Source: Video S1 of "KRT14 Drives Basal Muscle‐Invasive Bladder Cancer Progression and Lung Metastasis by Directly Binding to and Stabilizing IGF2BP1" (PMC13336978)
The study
The authors study the keratin KRT14 and the RNA-binding protein IGF2BP1 in basal-type muscle-invasive bladder cancer, using patient samples, mouse models and human bladder cancer cell lines.

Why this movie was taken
It is live imaging of IGF2BP1 mRNA in U5637 human bladder cancer cells carrying either an empty vector or HA-tagged KRT14 (overexpression). The cells carry a doxycycline-inducible IGF2BP1 reporter (5'UTR, coding sequence and 3'UTR) with 24 MS2 stem-loops inserted between the coding sequence and the 3'UTR. MCP-Halo protein binds these loops, so the reporter mRNA can be seen; the magenta signal is presumably this MCP-Halo label, and unbound MCP-Halo may also contribute. The picture seems to be two fields side by side, probably vector on the left and HA-KRT14 on the right, following the legend's order, but no labels are visible in the frames shown. Frame interval, total time and scale are not given.

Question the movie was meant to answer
Where is IGF2BP1 mRNA in these cells and how does it move, and does this differ between vector and HA-KRT14 cells?

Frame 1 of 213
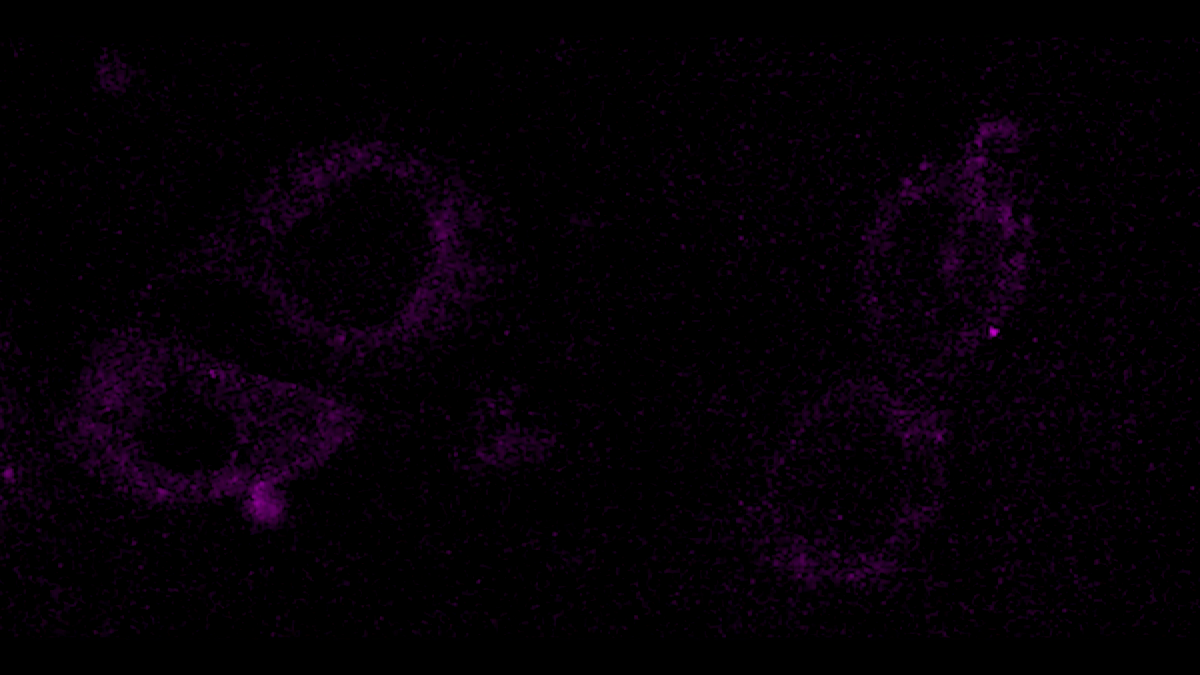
These bladder cancer cells are making a reporter version of the mRNA for IGF2BP1, an RNA-binding protein known from other work to stabilise and localise transcripts. Doxycycline drives its transcription in the nucleus. The mRNA is then exported, and in the cytoplasm it can diffuse, be translated, ride on motors, be held by cytoskeleton-associated proteins or be degraded. MCP-Halo bound to the 24 MS2 loops marks it along the way. Keratins such as KRT14 build intermediate filaments through that same cytoplasm, so the experiment asks whether extra KRT14 changes where the transcript sits or how freely it moves.

At the start, MCP-Halo occupies the cytoplasm and leaves the nuclei largely dark, which fits exported mRNA. The coat protein listed for this study carries a nuclear localisation signal, and in other MS2 systems such a signal gathers unbound coat protein in the nucleus (PMC6913125). Dark nuclei therefore argue against a large free pool, although nonspecific dye in the cytoplasm would look similar. The two presumed vector cells carry a broad, grainy perinuclear signal, and one has a brighter rounded mass at its edge, possibly a bleb or debris. In the presumed HA-KRT14 cells the signal is fainter and patchier, with smaller grains toward the upper cell's tip and one sharp punctum at its opposite margin. That could be an mRNP cluster or a dye aggregate. The same cell has a faint, broad patch within its nuclear area, possibly a transcription site or cytoplasm in a nuclear fold. A single frame cannot show mobility, and reporter levels may differ between cells.

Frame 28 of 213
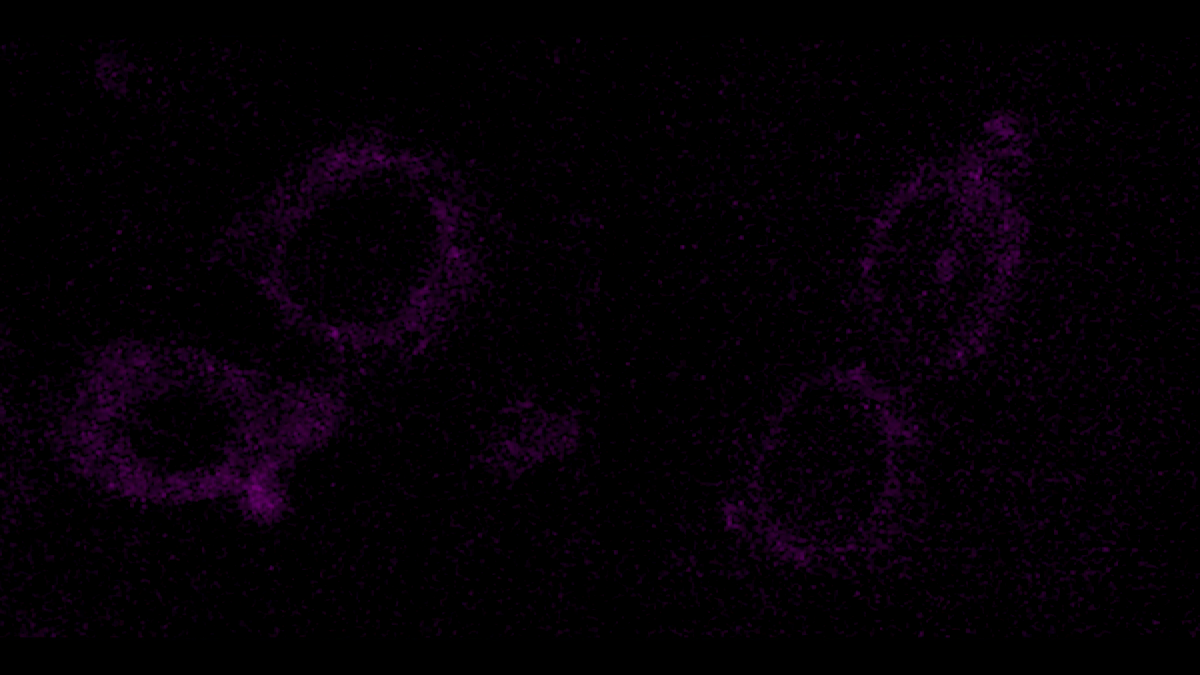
The reporter mRNA stays cytoplasmic in all four cells, with no net export wave or relocation. The main change is in small assemblies in the presumed HA-KRT14 cells. The upper cell's punctum wanders only slightly at the cell margin through frame 25, dimming from about frame 21, and is no longer distinct by frame 28. Such limited movement over many frames argues against freely diffusing single mRNAs and suggests a tethered mRNP cluster, or a trapped dye aggregate. Its loss could mean dispersal, bleaching or drift out of focus. The patch in this cell's nuclear area keeps its place, separate from the surrounding cytoplasm.

In the lower cell, the cytoplasmic patches beside the nucleus thin into a narrower rim, and from about frame 23 small grains and then a faint patch occupy the opposite margin. The outline shifts too, so cell movement or focus may explain this rather than mRNA transport.

The presumed vector cells keep their diffuse, grainy pool, but the lower one also holds a small grain beside its nucleus in nearly the same place through most of the interval. Held assemblies are therefore not confined to the HA-KRT14 cells.

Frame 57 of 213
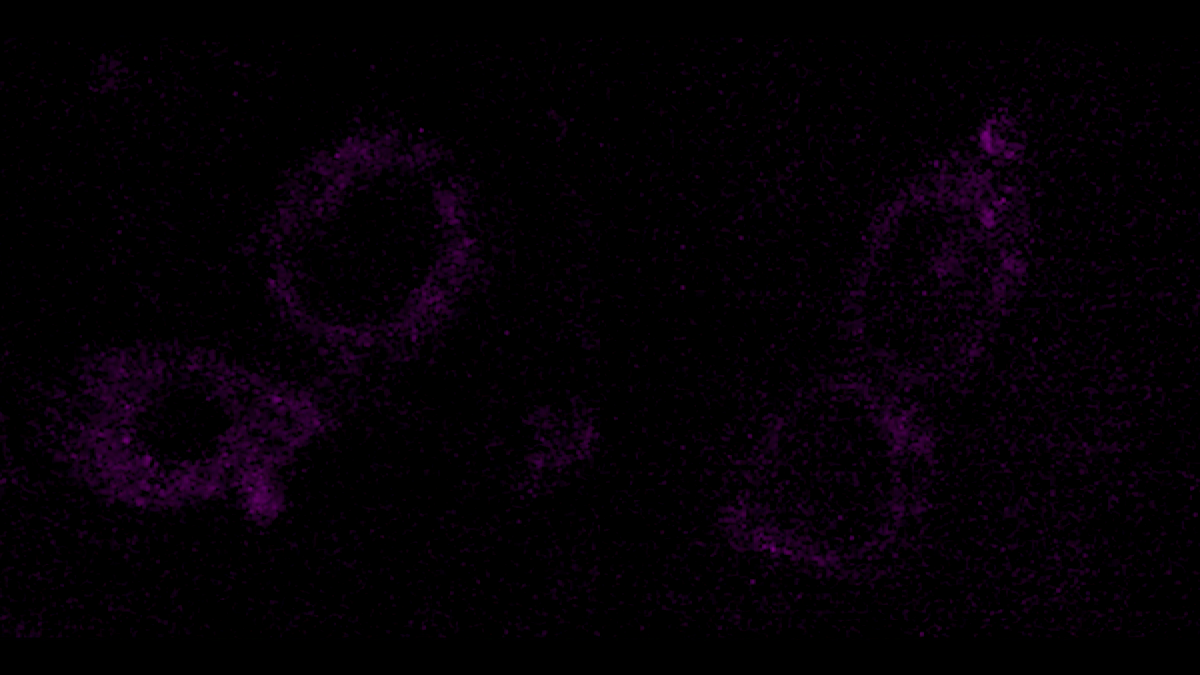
In the presumed HA-KRT14 cells, MCP-Halo now gathers repeatedly into compact assemblies at the cell edge. At the lower HA-KRT14 cell's outer corner, where only a faint patch stood at frame 28, a bright punctum appears by frame 33. Several lie there by frame 38. At 45 and 47 the clearest grain lies a short way inward along the margin, puncta are back at the corner from 49 to 54, and it is diffuse again by 57. The upper cell's protrusion similarly carries changing puncta near its tip. Its lost marginal punctum is matched by one close to the same place at frame 30, which is gone by 33, so its absence at 28 need not have meant dispersal.

Reappearance in the same pockets suggests mRNP clusters that move locally but stay confined, perhaps by a dense filament network or anchoring; keratin is not visible, so its role is a guess. Endosomes or lysosomes holding dye, moving through focus, would look similar.

The upper cell's nuclear patch persists throughout, so it is a stable structure, though rather broad for a single transcription site. The presumed vector cells keep a mainly diffuse pool, but the lower one retains its grain beside the nucleus to about frame 42 and shows another on a different part of the nuclear rim at 57. Its rounded mass also stays attached, favouring a cell protrusion over loose debris.

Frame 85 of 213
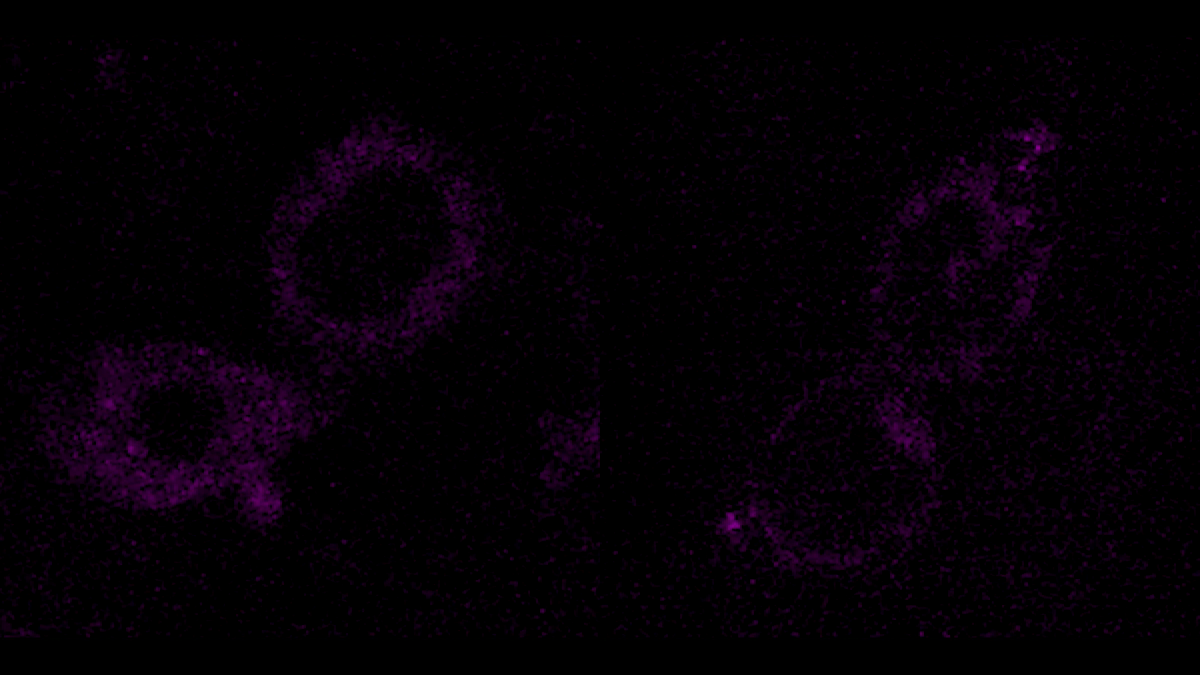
In the presumed HA-KRT14 cells, MCP-Halo assemblies keep coming and going within the same peripheral pockets. The lower cell's outer corner carries puncta from about frame 59 to 66, is mostly diffuse from 71 to 80, and has a bright one again at 85. The upper cell's tip loses its distinct puncta around frame 71 and regains them by 76, before the corner does. This staggered timing argues against one shared focus shift, and fits confined clusters moving locally or assembling and dispersing; dye-filled vesicles remain possible. A sharp punctum between the two cells appears at frame 64 and, at 66, lies roughly a tenth of a cell length away, then is gone. That may be one particle moving, but two sightings cannot establish a path.

The upper cell shifts gradually in the direction of its tip while its neighbour stays put, so the puncta travel with the protrusion. Its nuclear patch, fainter mid-interval, lies near an inward extension of cytoplasm at 85, making a nuclear fold somewhat likelier than a transcription site.

The lower presumed vector cell keeps a punctum on its nuclear rim through nearly the whole interval, and a second grain joins it further along the rim from about 83. These are steadier than the HA-KRT14 edge puncta and fit mRNPs, or vesicles, held next to the nucleus. The upper vector cell remains mostly diffuse.

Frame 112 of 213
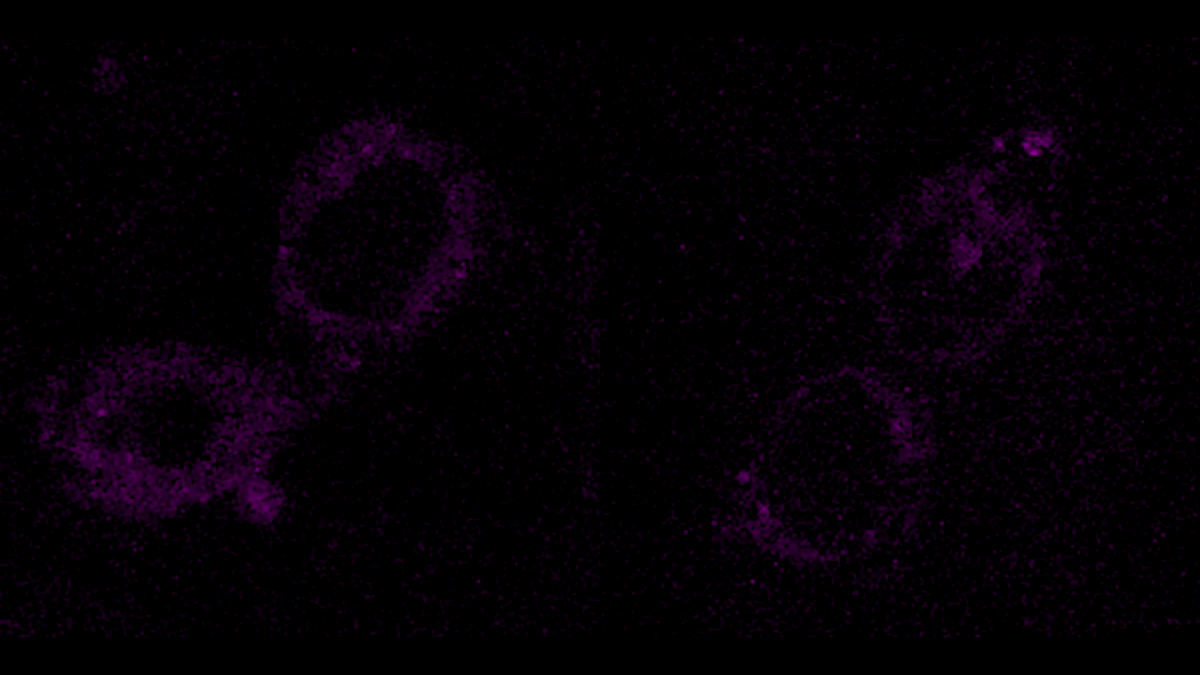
In the upper HA-KRT14 cell, the MCP-Halo patch in the nuclear area becomes continuous with the surrounding cytoplasm. An inward tongue approaches it from about frame 85, the patch brightens markedly by 97, and by 107 to 112 signal bridges patch and rim. This strengthens the reading of a cytoplasmic pocket indenting or overlying the nucleus, now opening toward the protrusion, although a change of tilt or focus could reveal an existing connection. Bright puncta appear at the protrusion's base at 89 and within the patch and along the tongue at 109. A string of grains links tip and body at 103. mRNPs may therefore move along this process, but direction cannot be read, and vesicles would look alike.

In the lower cell, the bright corner punctum persists to about frame 96 and gives way to smaller grains at 97 to 103, some higher along the margin, and to two puncta closer to the nucleus at 112. This could be a cluster splitting or being carried inward, though the corner itself has faded and may have retracted, and particle identity is lost between pictures.

The lower presumed vector cell keeps both grains on its nuclear rim through most of the interval, one of them bright at 90 to 93 and 105 to 107. Long-lived perinuclear assemblies therefore occur without added KRT14, while the upper vector cell stays mainly diffuse.

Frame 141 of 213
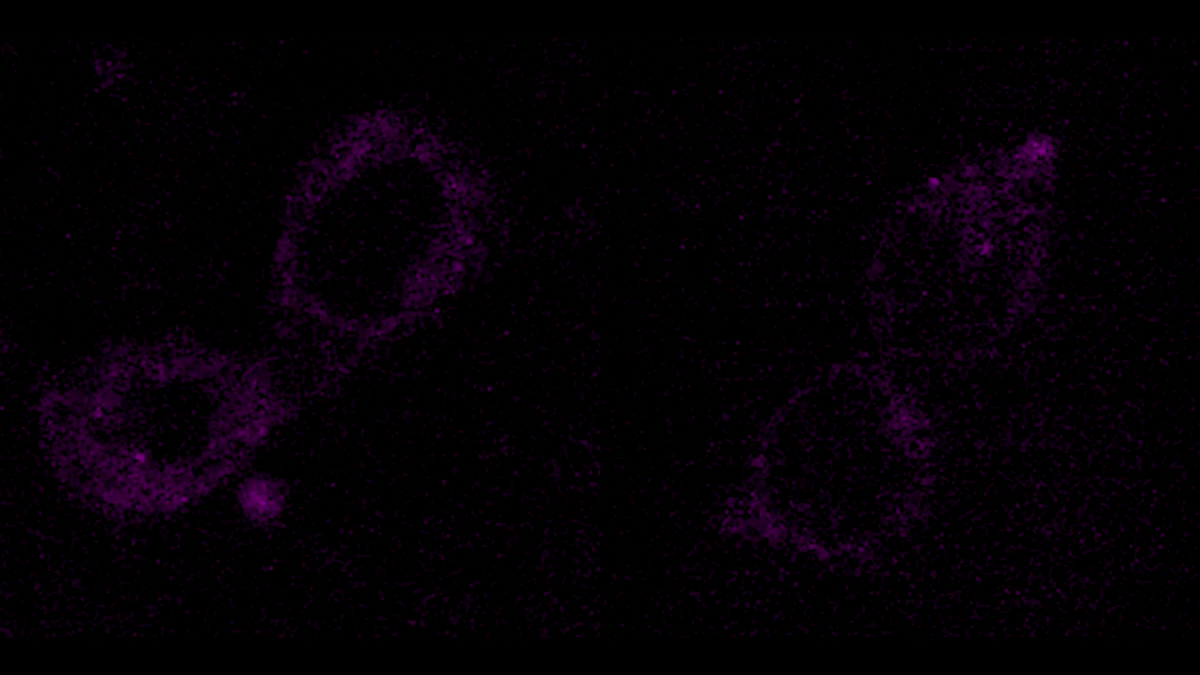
In the upper HA-KRT14 cell, MCP-Halo-filled cytoplasm now spreads from the nucleus into the protrusion. The tip stood nearly apart from the body at frame 112, but from about 122 the two merge into a wedge, which could reflect cytoplasm flowing forward, a shape change or tilt into focus. The nuclear patch is the inner end of this wedge, with a punctum often within it from 117 to 135, further favouring a fold or indentation over a transcription site.

The assemblies differ in behaviour. Tip puncta rearrange between samples, whereas one on the cell's shoulder is seen repeatedly from 127 to 141 and drifts only slightly away from the tip, dimming at the end. That suggests local confinement, of either an mRNP cluster or a dye-filled vesicle. In the lower cell, both puncta seen at 112 are gone by 117 and the corner again holds a diffuse patch, so it had not permanently retracted.

The lower presumed vector cell shows the steadiest assembly: its nuclear-rim punctum is present throughout, nearly in place, and moves with the rim rather than through the cytoplasm. Grains also appear from 114 to 124 in the thin strip of cytoplasm between the two vector cells. The neck joining the rounded mass to the lower cell thins from about 120, leaving a gap by 141 while the mass itself stays in place: a bleb may have detached, or its neck left focus.

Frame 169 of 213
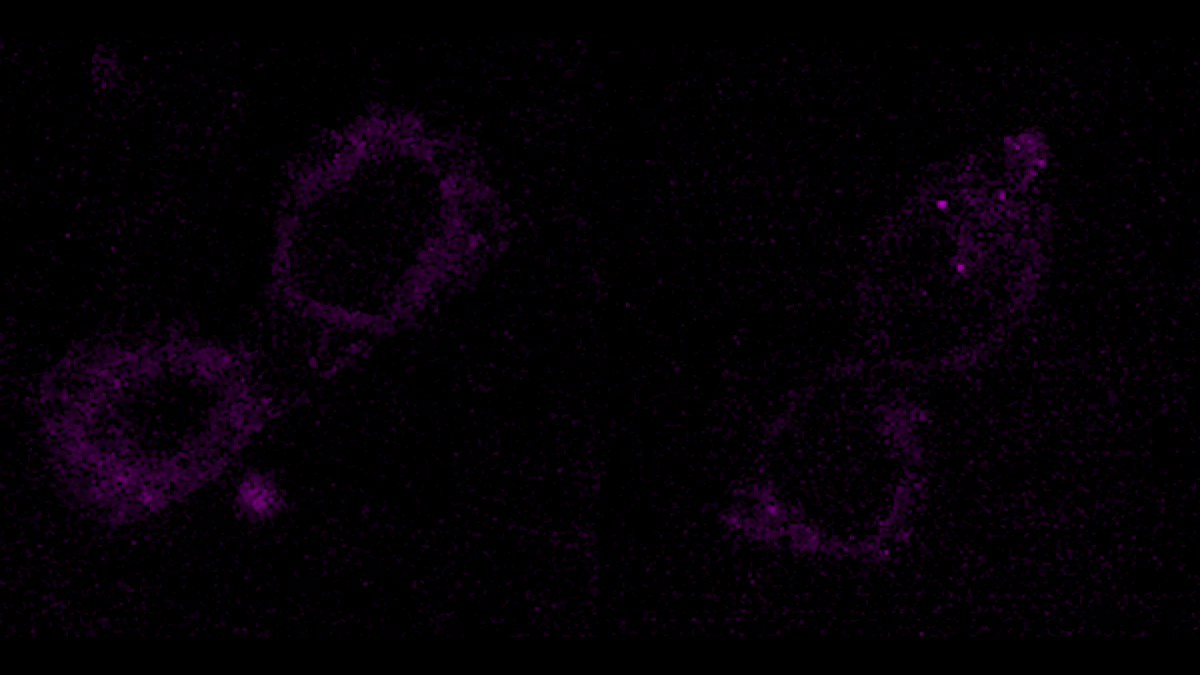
The upper HA-KRT14 cell repeatedly holds MCP-Halo at one small site beside or over the nucleus, at the inner end of its cytoplasmic wedge. Two puncta lie there around 145 to 152, and from then to 171 one recurs in almost the same place, bright at 155, 164 and 169 and weaker at 160. The signal around it is continuous with the wedge, so mRNPs or vesicles lodged in a nuclear indentation remain the simplest reading; a transcription site at the nuclear edge cannot be excluded.

The shoulder assembly is lost by 150, limiting the anchoring seen earlier. A sharp punctum slightly further inward at 169 may be unrelated, and a bright spot outside any cell at 160 shows that isolated flashes need not be mRNA. The tip and the lower cell's corner keep their pools, with grains changing within them, consistent with local confinement.

In the lower presumed vector cell, the long-lived nuclear-rim punctum lasts to 157 and is missing from 160, by dispersal, bleaching or loss of focus. From about then, the cytoplasm on the same side of the nucleus becomes brighter and grainier than the rest of the cell. The reporter, or vesicles holding dye, is thus gathering in a perinuclear zone here too, so such gathering need not depend on added KRT14. A change in cell thickness could contribute as the cell rounds. Grains also recur between the vector cells at 162 to 167.

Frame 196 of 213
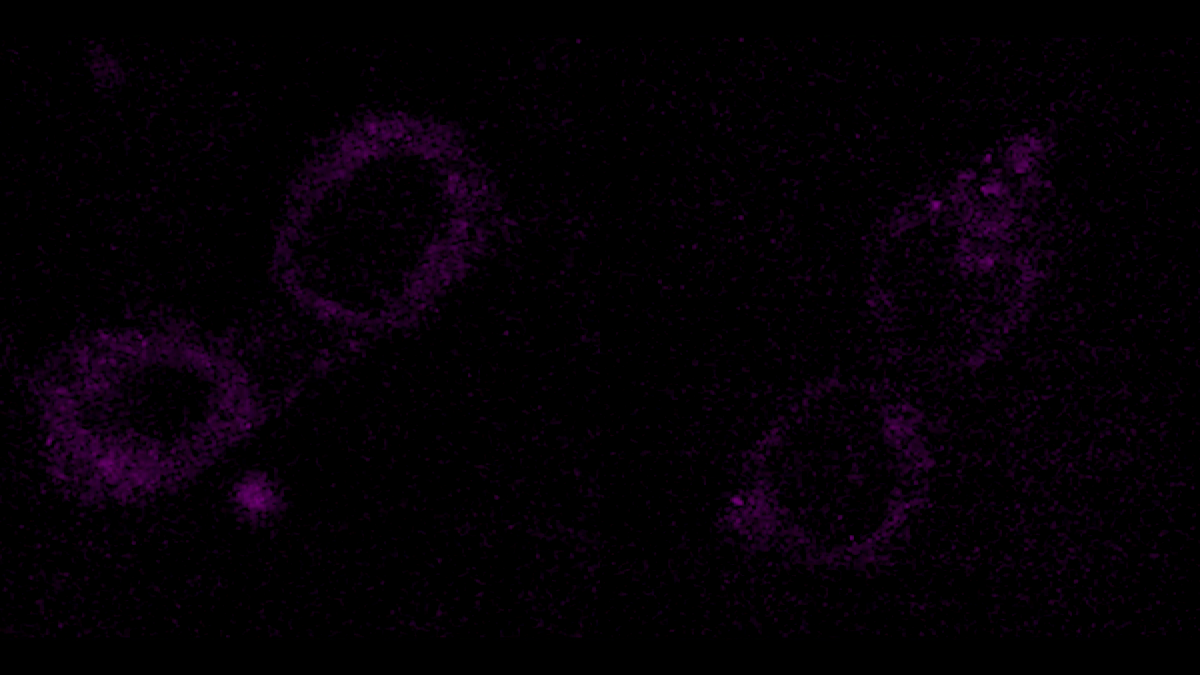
The upper HA-KRT14 cell now holds more discrete MCP-Halo assemblies where its body narrows into the protrusion. Grains in this region become more numerous from about frame 187, and by 196 several bright ones lie between nucleus and tip. mRNPs may be clustering or being retained there, although vesicles or a flatter region entering focus would look similar. The shoulder punctum seen at 169 is present in the same small area in nearly every picture to 196, with two side by side at 189. This supports local confinement, though it cannot prove one lasting particle.

The nuclear patch broadens from 173 and stays joined to the granular cytoplasm, often with a punctum inside it. A cytoplasm-filled indentation therefore remains likelier than a transcription site.

The lower cell keeps its outer-corner pool, while grains at a second corner appear intermittently between 173 and 187, and that corner fades by 189.

The lower presumed vector cell keeps its brighter, granular zone on one side of the nucleus, with several grains inside it, while the rest of its cytoplasm stays diffuse. This is a broader and less sharply punctate concentration than in the HA-KRT14 protrusion. A thin strand, probably a cell process, runs between the vector cells from about 184 and carries small grains at 187 and 193; transport along it is not shown.

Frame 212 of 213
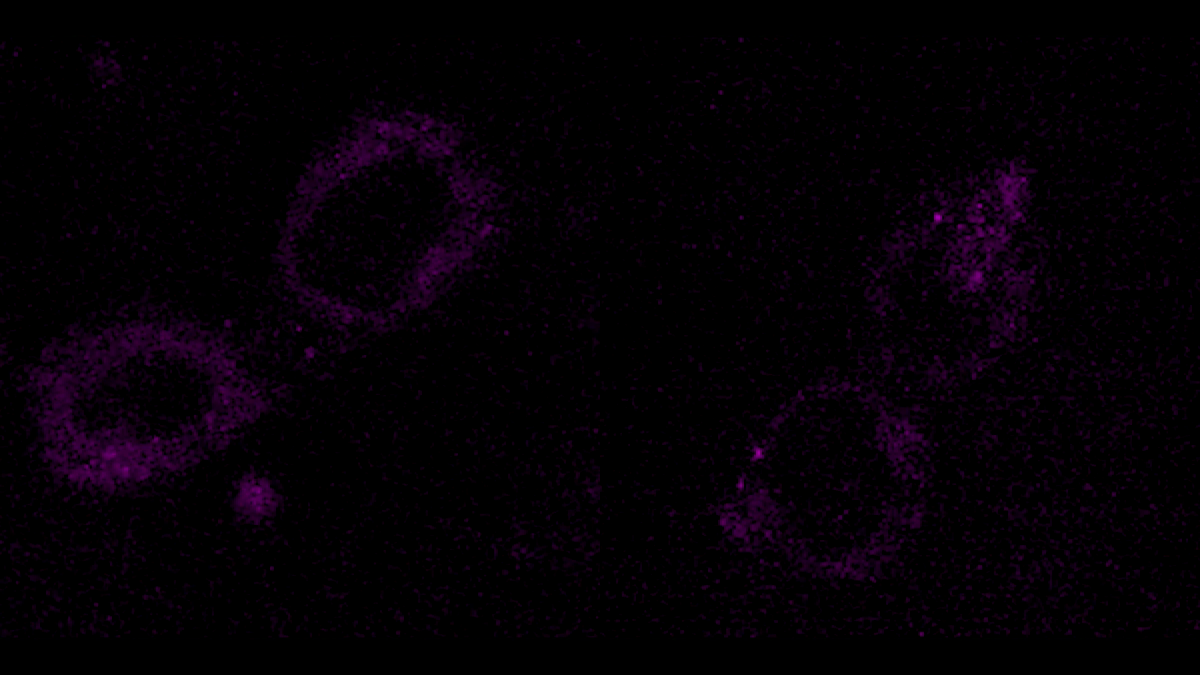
The upper HA-KRT14 cell keeps its MCP-Halo assemblies in the zone between nucleus and protrusion, where they rearrange without a clear net direction. The shoulder carries two puncta at frame 199, a weaker one at 201, and one or more from 204 to 212, all within the same small area. This supports lasting local confinement, although exchange of puncta could look the same. The nuclear patch is diffuse around 199 to 204, then compact at the inner end of the granular cytoplasm from 207. It stays joined to that cytoplasm, which favours an indentation over a transcription site. At 212 the tip sits closer to the nucleus, perhaps through slight retraction or tilt.

In the lower cell, puncta sit on the margin above the outer corner at 201 and again at 210 and 212, two in each of the last pictures. They could be the same particles moving along the margin, but the gap at 204 to 208 leaves their origin open.

The lower presumed vector cell's perinuclear zone is at its most prominent by 210 to 212, holding several bright grains, and small grains recur between the vector cells, distinct at 212. Assemblies are therefore not exclusive to HA-KRT14 cells. The difference lies more in contrast and place: sharp puncta over a dim pool at the HA-KRT14 cell edges, softer grains near the nucleus in a vector cell. With two cells per condition, the movie shows neither the cause of this difference nor directed transport.

